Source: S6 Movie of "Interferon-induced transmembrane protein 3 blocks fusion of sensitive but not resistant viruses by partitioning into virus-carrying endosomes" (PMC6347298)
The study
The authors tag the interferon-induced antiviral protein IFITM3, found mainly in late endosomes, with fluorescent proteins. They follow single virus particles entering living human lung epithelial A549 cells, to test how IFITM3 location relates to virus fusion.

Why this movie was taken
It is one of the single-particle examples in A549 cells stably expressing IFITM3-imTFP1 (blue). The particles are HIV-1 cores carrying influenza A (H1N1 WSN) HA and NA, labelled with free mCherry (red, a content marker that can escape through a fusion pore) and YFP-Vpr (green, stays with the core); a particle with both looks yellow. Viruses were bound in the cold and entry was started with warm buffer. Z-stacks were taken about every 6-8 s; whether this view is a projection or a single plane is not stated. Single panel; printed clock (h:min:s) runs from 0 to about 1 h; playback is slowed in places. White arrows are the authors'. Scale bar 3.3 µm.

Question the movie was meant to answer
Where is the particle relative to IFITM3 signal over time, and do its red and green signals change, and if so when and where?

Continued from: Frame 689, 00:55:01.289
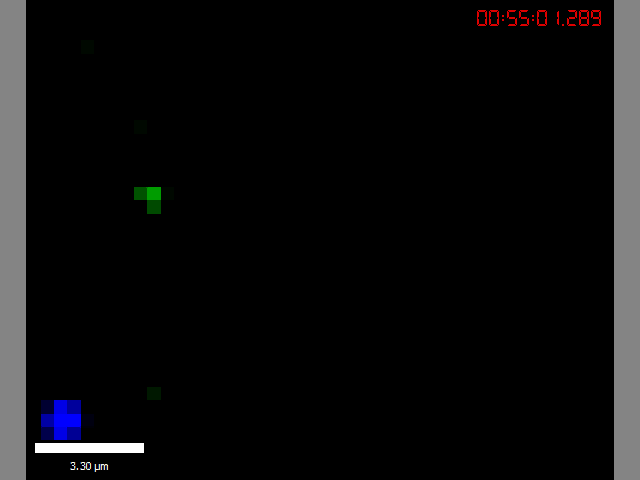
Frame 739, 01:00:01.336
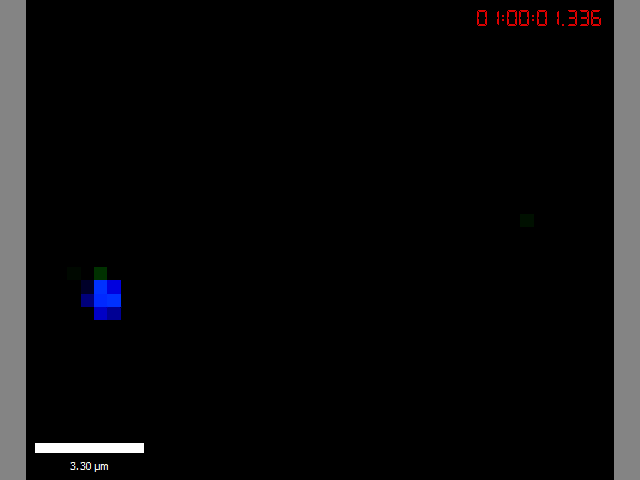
The viral core, fused long ago, meets an IFITM3 compartment only at the end, more than 27 minutes after it lost mCherry, so this contact cannot explain the release. mCherry never returns. The core drifts 2–3 µm, while an IFITM3 compartment, possibly a new arrival, is about 5 µm away by 56:37 and closes in. At 58:49 the core's Vpr signal is clear for the last time, about 1.3 µm from the compartment's centre, and a dimmer spot abuts the compartment at 59:13. No separate Vpr spot is detectable at 59:25–59:37, and only a faint one lies beside the compartment at 59:49–1:00:01. The core could be free in the cytosol and passed by chance, or both could be moved by cytoplasmic flow or cell shape change; lasting capture is not shown.

YFP-channel signal also appears inside the compartment, but it was there while the core was still microns away. Bleed-through, autofluorescence or other viral cargo fits better than core entry, though the stronger overlap at 59:13 leaves some doubt.

The core's Vpr signal flickers around a low level, nearly vanishing at 55:49 and recovering by 57:13–57:25. Vpr shedding, bleaching or focus could explain this, and the spot's identity is uncertain after 58:49.

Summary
Influenza HA carries this HIV-1 core into the cell: in influenza entry generally, endosomal acid refolds HA, which merges the viral and endosomal membranes. For 31 minutes the particle kept its mCherry with YFP-Vpr while creeping inward by micrometres, either on the surface or, later, in an endosome poor in IFITM3. Both labels dimmed slowly over the first 20 minutes, probably by bleaching, and mCherry then fluctuated around a roughly level signal. IFITM3 compartments meanwhile moved faster, clustered by 18:49 and came apart by 20:25–20:49. One overlapped the virus at 23:37–23:49 and left without visibly changing it. A bright mixed-signal body passed within 2 µm at 15:49, and a later mCherry-rich body, probably the same one, did so at 22:49, also without effect.

mCherry was still present at 31:13, gone at 31:19, and never returned. Vpr persisted, so HA most likely opened a lasting pore that released the fluid content within about 6 s and left the core behind. The core then wandered. Its Vpr held steady for about 12 minutes and faded gradually after about 43 min, as expected if tagged Vpr leaves the core after fusion [PMC4625717], though bleaching would look similar. An IFITM3 compartment came beside the core at 58:49, long after release; the dim spot touching it from 59:13 was no longer certain to be the same core.

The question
The particle stayed outside bright IFITM3 compartments almost throughout. Exceptions were brief contact at 23:25–24:01, without mCherry loss, and close apposition from 29:43 to 31:13, when the compartment sent thin processes toward the virus. mCherry disappeared between 31:13 and 31:19 while Vpr remained, as that contact was ending; at 31:19 only a faint IFITM3 spot lay about 1 µm away and the main compartment was 2.2 µm off.

The movie clearly shows the order and timing of the signal changes, and fusion is their best explanation. A second particle still showing mCherry later argues against general bleaching. The movie answers location only partly: fusion probably occurred in an IFITM3-poor endosome, but low IFITM3 levels or transfer during contact could be missed, and depth is unclear. In earlier work such content release was undetectable in IFITM3-overexpressing cells [PMC3974867], so an escape like this is probably rare. One particle cannot show that IFITM3 position determines fusion.

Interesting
1. An IFITM3 compartment extended a thin process beside the virus at 31:13, one 6 s step before mCherry vanished. Endosome contact might deliver acid or alter lipids; coincidence is equally possible. Confidence is low. Faster imaging with a pH sensor, compared with contact rates around unfused particles, would test this.

2. After fusion Vpr stayed steady for about 12 minutes, then faded over the next 15. A core that begins to shed Vpr only after a delay would do this; so would bleaching or slow loss of focus. Confidence is moderate that the fading is real, low for its cause. Intensity traces from full z-stacks, compared with unfused particles in the same cells and with Vpr appearing in the nucleus, would separate these.

3. IFITM3 compartments clustered, then separated, and one overlapped the virus without keeping it. IFITM3-rich late endosomes may tether or kiss-and-run without mixing with the virus's carrier. I am fairly confident that contacts are transient, but not that membranes touched. Rab5 and Rab7 markers, a fluid-cargo exchange assay and correlative electron microscopy could tell.

